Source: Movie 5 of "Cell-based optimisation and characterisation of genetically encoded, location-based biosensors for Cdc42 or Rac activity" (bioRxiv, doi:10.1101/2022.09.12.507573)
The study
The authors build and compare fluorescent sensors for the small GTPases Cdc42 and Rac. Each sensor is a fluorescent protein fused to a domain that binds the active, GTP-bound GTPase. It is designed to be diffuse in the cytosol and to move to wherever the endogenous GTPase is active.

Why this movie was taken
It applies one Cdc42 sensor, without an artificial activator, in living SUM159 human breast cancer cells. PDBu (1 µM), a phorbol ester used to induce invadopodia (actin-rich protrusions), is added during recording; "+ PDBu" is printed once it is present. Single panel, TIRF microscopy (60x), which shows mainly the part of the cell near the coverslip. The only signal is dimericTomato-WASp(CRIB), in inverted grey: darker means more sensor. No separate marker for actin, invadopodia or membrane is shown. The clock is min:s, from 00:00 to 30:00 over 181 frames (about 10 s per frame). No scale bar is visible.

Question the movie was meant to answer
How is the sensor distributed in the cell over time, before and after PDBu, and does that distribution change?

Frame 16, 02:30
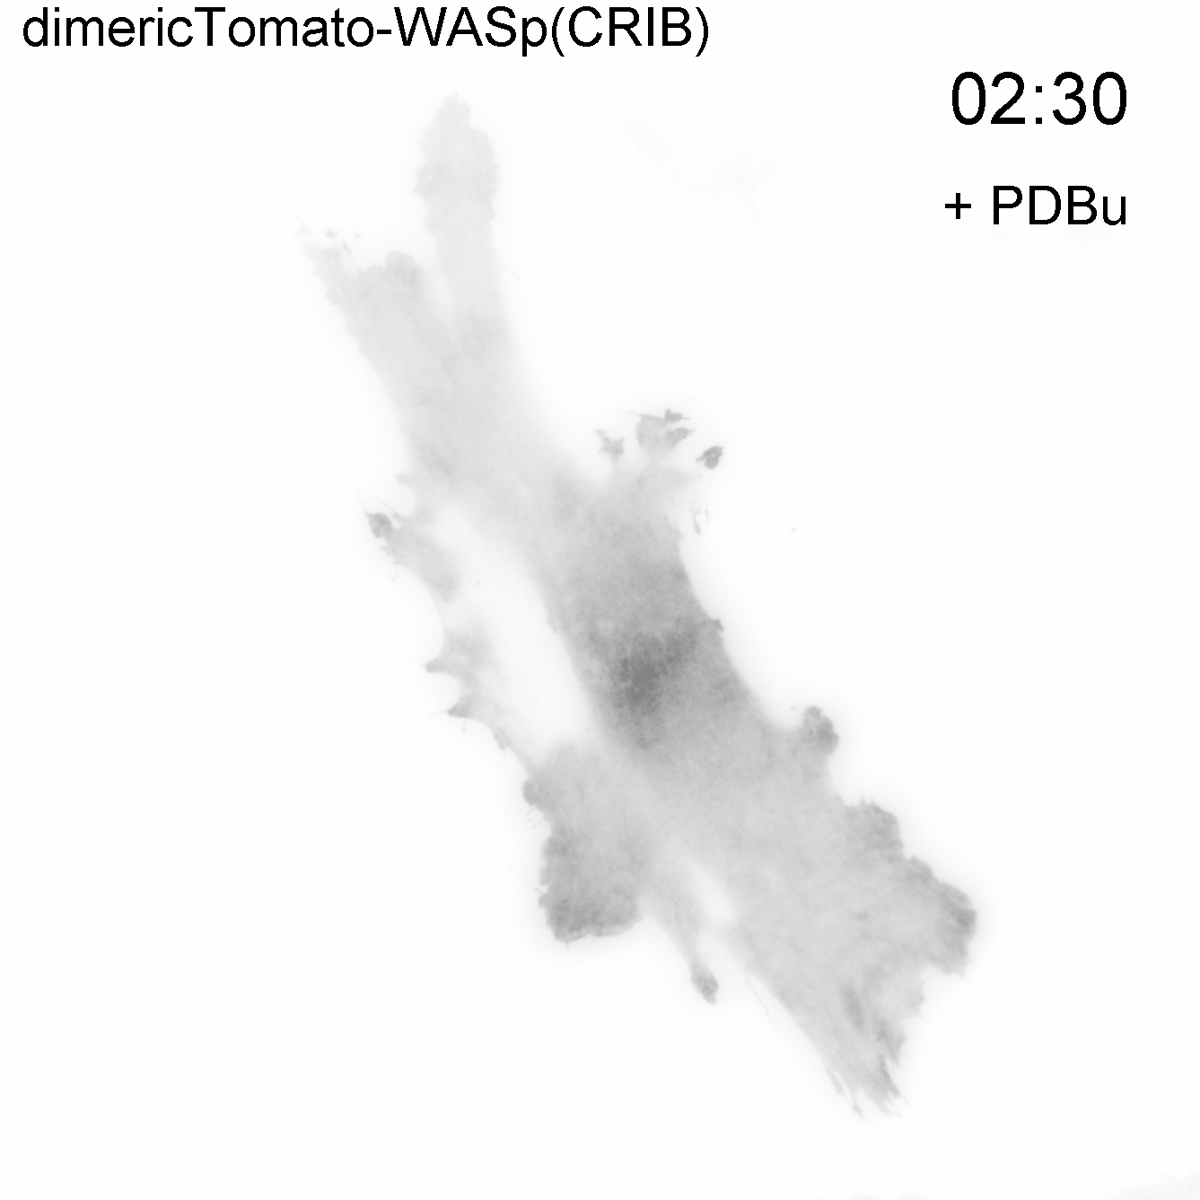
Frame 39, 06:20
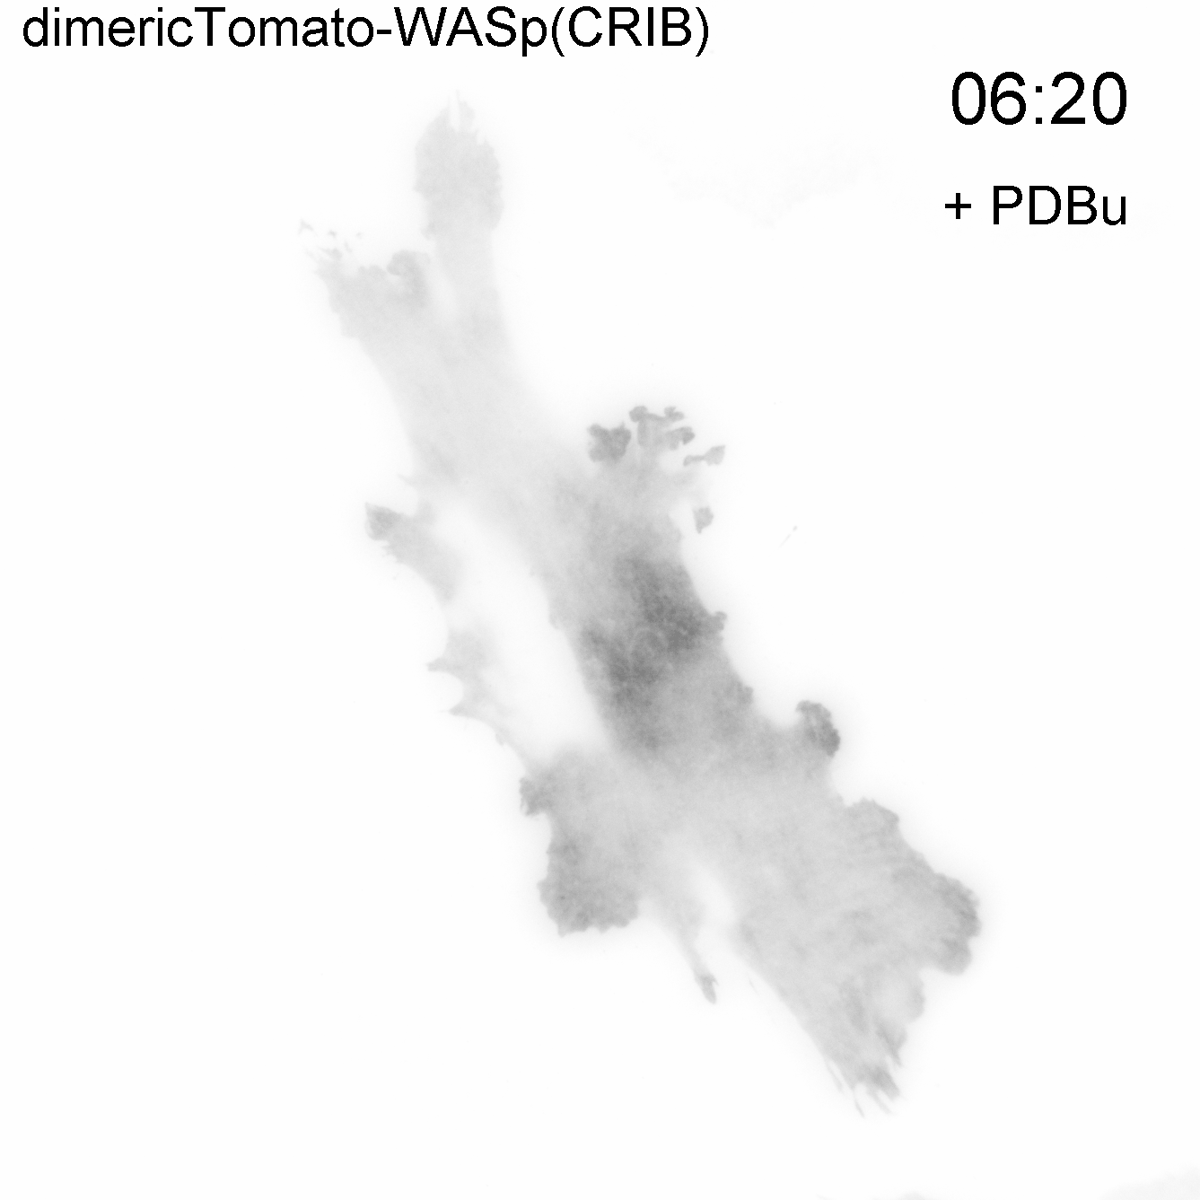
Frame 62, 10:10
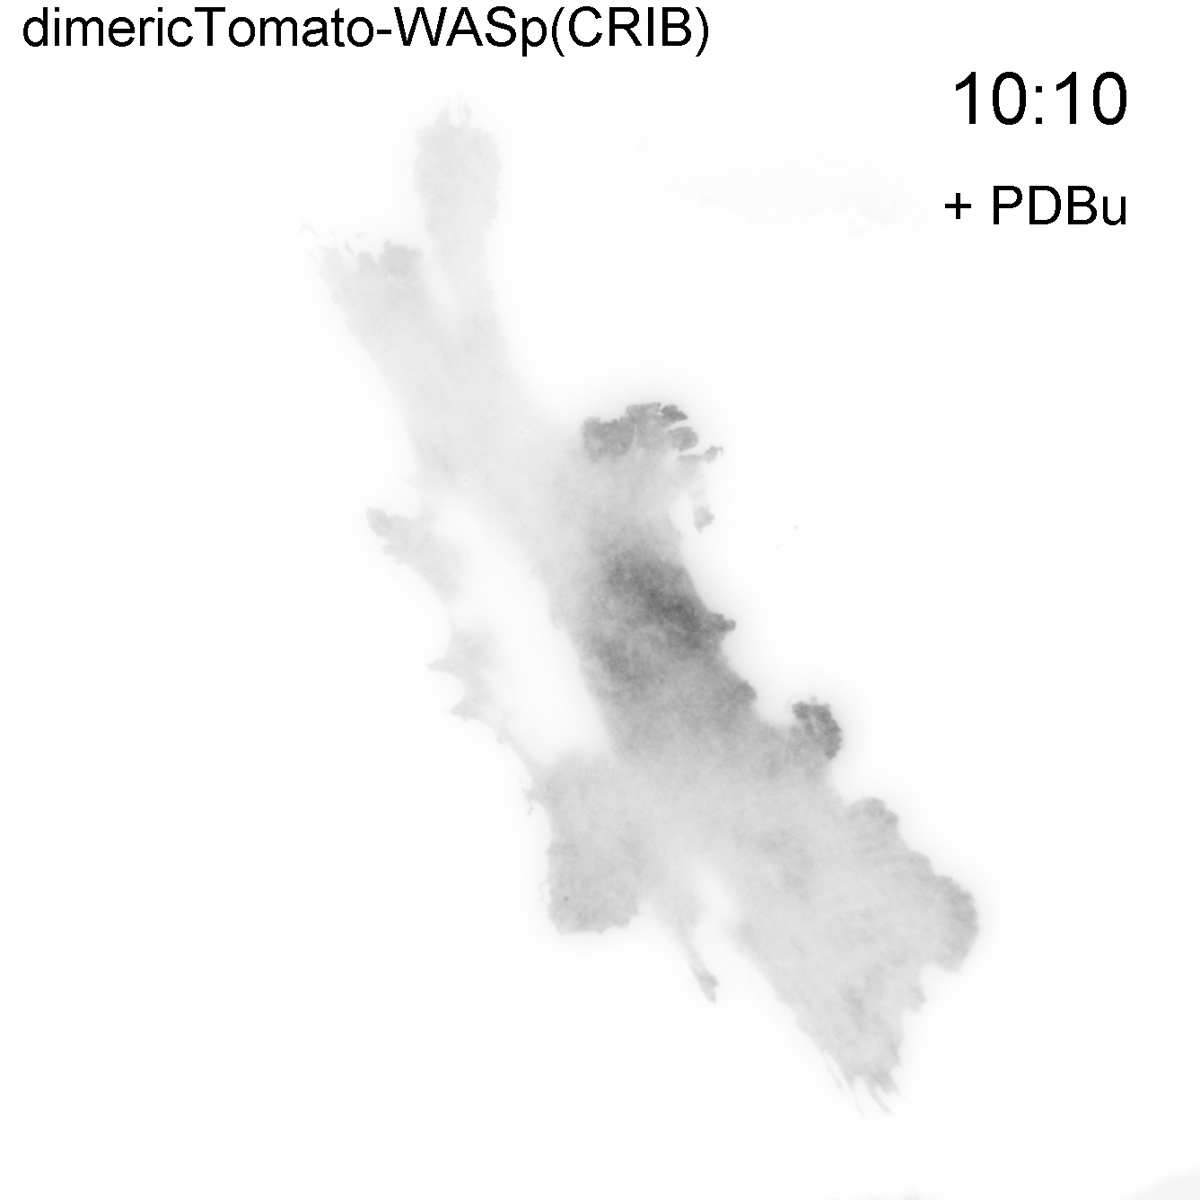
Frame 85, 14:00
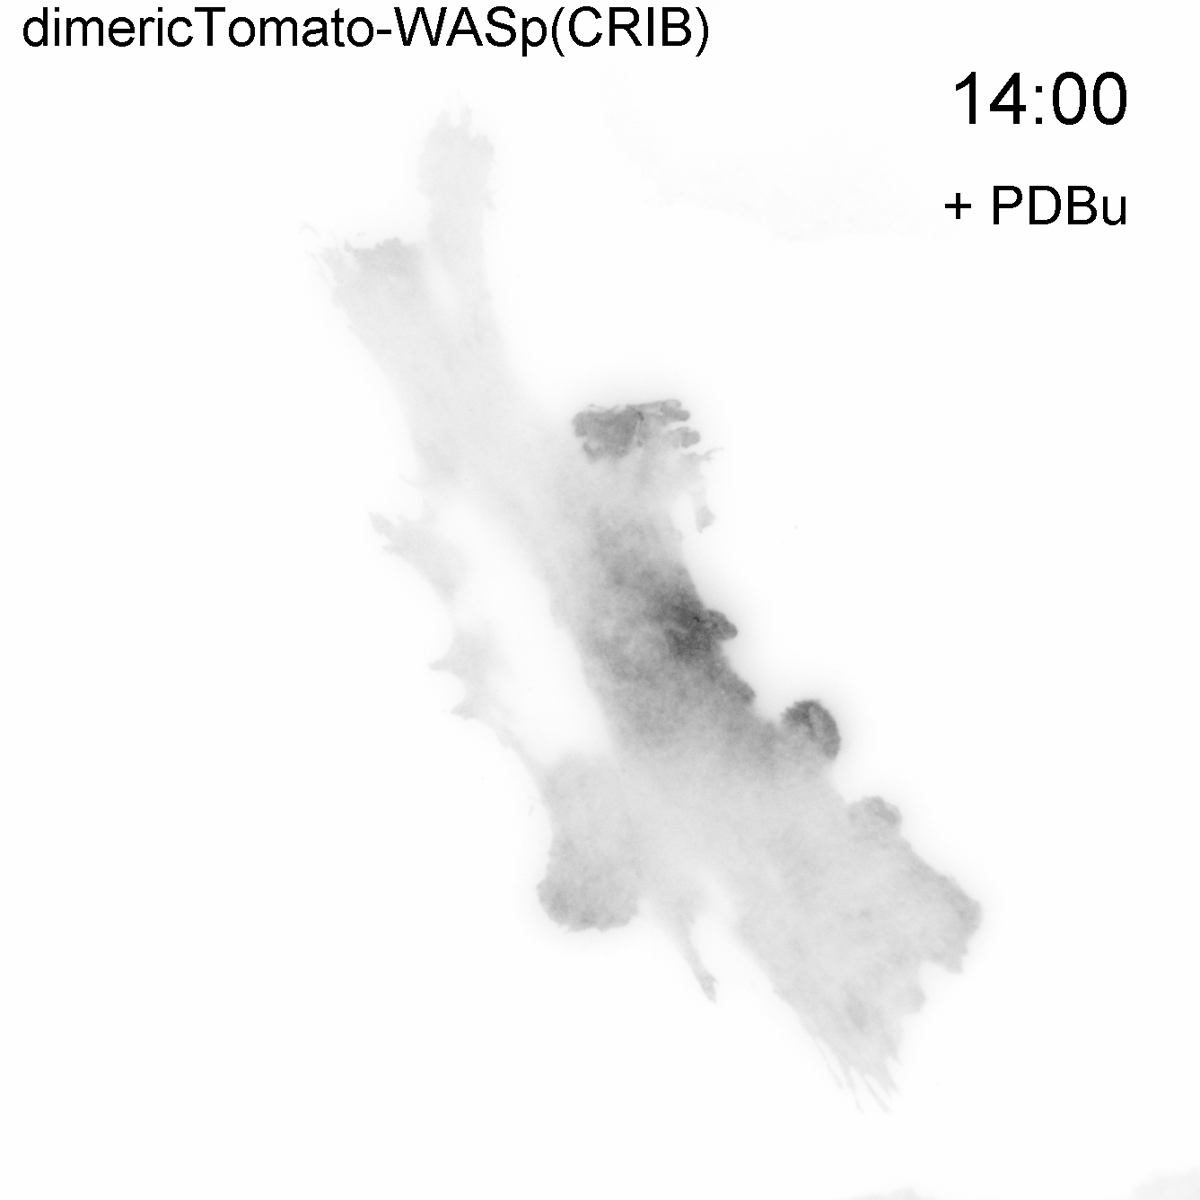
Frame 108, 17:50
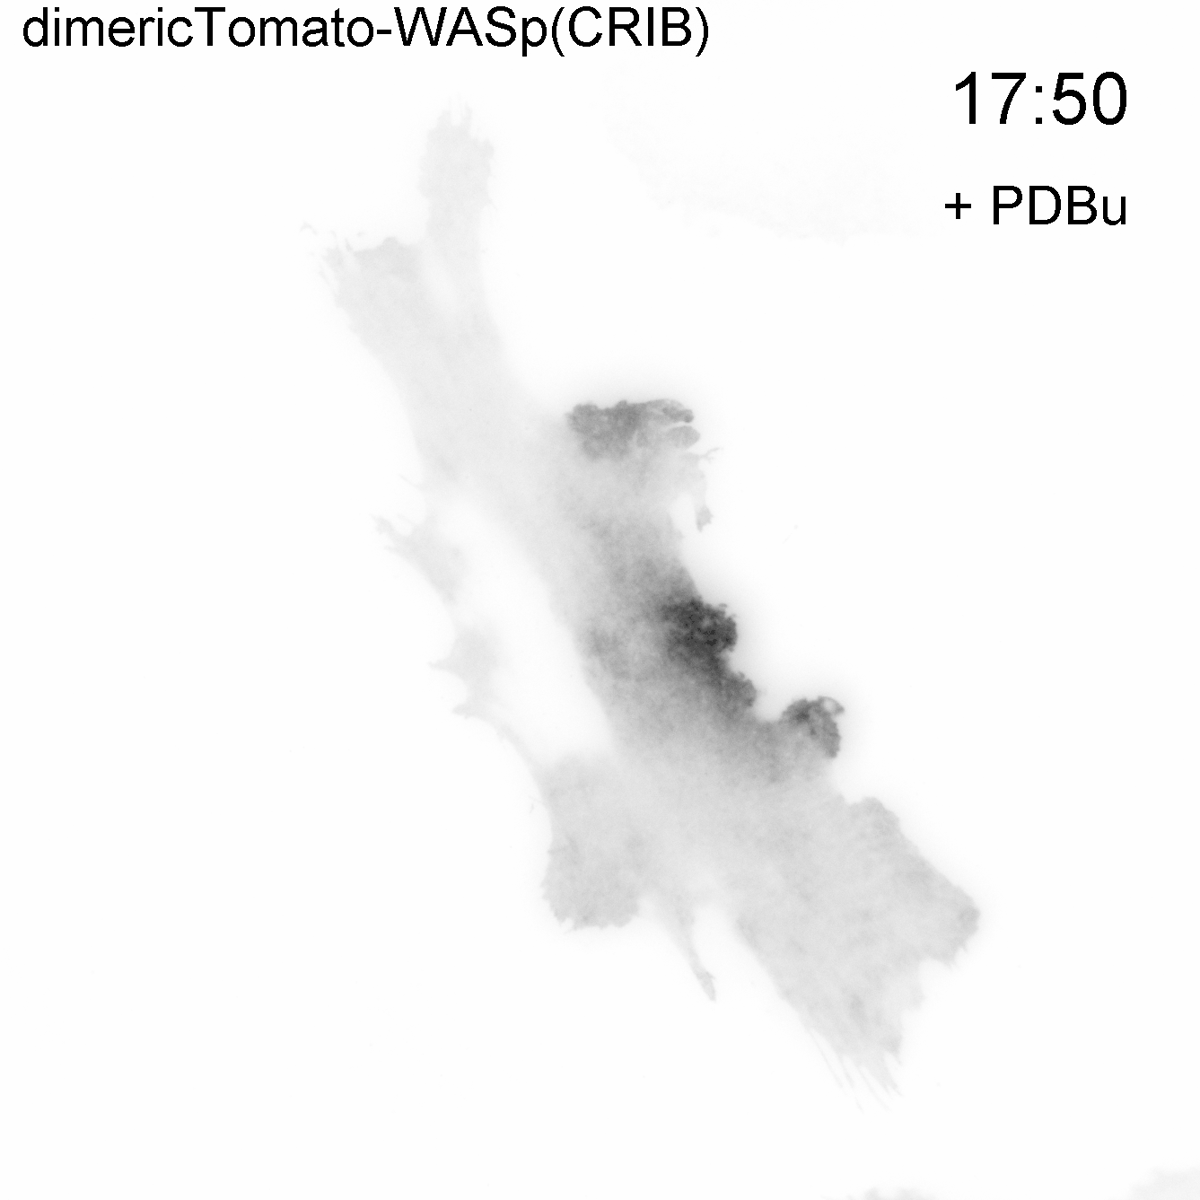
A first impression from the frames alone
A uniform stimulus gives a global response that collapses onto one flank domain (possible competition between Cdc42 sites). Frames: soon after PDBu nearly every margin gains sensor. Most rims then fade, while one bump beside the body darkens from about frame 67 and dominates to the end. Knowledge: PDBu reaches the whole cell, and in budding yeast Cdc42 clusters compete for shared polarity proteins. Inference: this cell may break symmetry through a limiting exchange factor or scaffold, turning uniform protein kinase C activation into one sustained Cdc42 domain. The background says nothing about such focusing. Limited sensor and bleaching could exaggerate it.

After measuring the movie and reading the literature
Cdc42 sensor narrows to a few patches
After a drug that reaches the whole cell, the signal of a Cdc42 sensor narrowed to a few bright patches in 3 of 3 sensor cells and not in the 1 control cell, but nothing tested here shows whether the patches compete.

What was not tested comes first. Competition between sites needs local inhibition of the bright site, varied sensor dose and a membrane or volume marker. None is available, so the mechanism stays open.

What is seen: after PDBu the sensor signal becomes focused in 3 of 3 sensor cells and not in 1 of 1 untagged control cell. The control also builds a ruffled lobe, so generic protrusion is an unlikely full explanation, but one control cell cannot exclude uneven contact. In the left Movie 6 cell the focusing partly reverses, and a jump in total signal could be a focus change.

The early 'nearly every margin' response is less general. Nine of 12 edge sectors rise in Movie 5, 7 of 12 in the right Movie 6 cell and 2 of 12 in the left, against 3 of 12 in the control. In Movie 5 the nine sites with printed onsets all start at frames 12-16.

The end state in Movie 5 is not one domain. Flank, top tuft and bump grow 2.4-, 2.7- and 2.1-fold and coexist to the end, together going from 11% to 43% of signal. The flank rises from the start, beside a body zone that was brightest before PDBu. The other seven sites fall below baseline in absolute grey level. Whether they fall more than cytosol depends on the reference: at the end the rim ratio is 0.90 over lobe interior, 1.11 over extension interior, 0.72 over body. Adaptation is therefore possible, not shown.

Evidence on competition is mixed. For it: two near-equal zones in the left Movie 6 cell diverge, and in the right cell one lobe fades as the main site speeds up. Against it: coexistence in Movie 5, and a rim fade that with one reference comes before the flank's fastest growth; the losing Movie 6 zone also drifts and breaks up. Near-zero fast correlations say little, since the test misses small coupling. Bleach correction, stated for Fig. 7C and estimated near 1.3x, cannot create the bright sites.

I favour sustained activation at a few invadopodia-like sites plus sensor redistribution, about 55%. The paper reports restricted accumulation, and Fig. S5F pictures two zones becoming one, without discussing dynamics in what I read. Cdc42 competition and coexistence are established in yeast and theory. The related ARHGAP17 study was not read, so novelty is uncertain.

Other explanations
1. Competition for a shared GEF, scaffold or Cdc42 pool (about 20%). For: left Movie 6 cell, zones 157 and 165 at frame 65, then 203 and 131 at frame 121. Right Movie 6 cell, the top-left lobe relative to body falls at 0.134/min in frames 91-120, when the main site's slope rises from 0.036 to 0.123/min. Against: three sites coexist in Movie 5; with the lobe reference, rims fade mostly at frames 31-60 when flank growth is slow (1.2 grey levels/min) and little at 91-150 when it is 4.2. That timing argument weakens with the extension reference. The fading Movie 6 zone also drifts and breaks up. High-pass correlations near zero are weak evidence: injected opposite fluctuations of 0.5 grey levels gave only r -0.11, of 2 gave -0.63.
2. Sensor depletion alone makes the fade (about 13%). For: interiors fall as bright sites grow. Against: rims fall relative to two of three references, not clearly the third.
3. Contact, thickness, focus or protrusion in TIRF (about 9%). For: areas change (tuft 134 to 555 px), signal jump in Movie 6 left, 3/12 control sectors above 1.10; authors warn of it. Against: no focusing in the control's lobe, but one cell.
4. Bleaching, correction or scaling alone (about 3%): a uniform factor cannot reorder sites.

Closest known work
Nearest opened: PMC10234108, journal version of the source: same movies, local accumulation after PDBu, 'representative of three repeats'. Left as new: the measured early rise at many margins (2 of 3 cells), the later fading and the coexisting final sites.
PMC4728132 (passages opened): yeast Cdc42 clusters compete for a shared pool and resolve to one; same many-to-few shape, shown by perturbation; organism, stimulus and end state differ.
PMC8116050 and PMC5916526, passages opened: competition versus coexistence; several lasting sites are an expected outcome.
PMC8756770 (passages opened): Cdc42 FRET in invadopodia of ovarian cancer cells; no timing across sites in the passages read.
PMC7480108 (abstract only): TKS5 binds the Cdc42 GEF FGD1. PMC11933580 (abstract only): VAV1 and Cdc42-GTP at macrophage podosomes.
Kreider-Letterman et al. 2023 (ARHGAP17 and Cdc42 at invadopodia), cited by the source with shared authors, was not found in three searches and not read (a check was a guessed id); it may already describe these dynamics.

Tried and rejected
Single winner in Movie 5: rejected, tuft and bump persist. Flank start at frame 67: rejected, onset frame 12. My own earlier claim that rims return to interior level before the flank grows fastest: withdrawn as a general statement, because it depends on the reference. High-pass correlation as evidence against coupling: downgraded after an injection test. Bleach correction as the whole cause: rejected. A first noise test in one patch gave 1.6x, but intensity fell at the same time; replaced by the regional fit. An edge/interior ratio in a check was cut off in output; a new sector version is in a check.

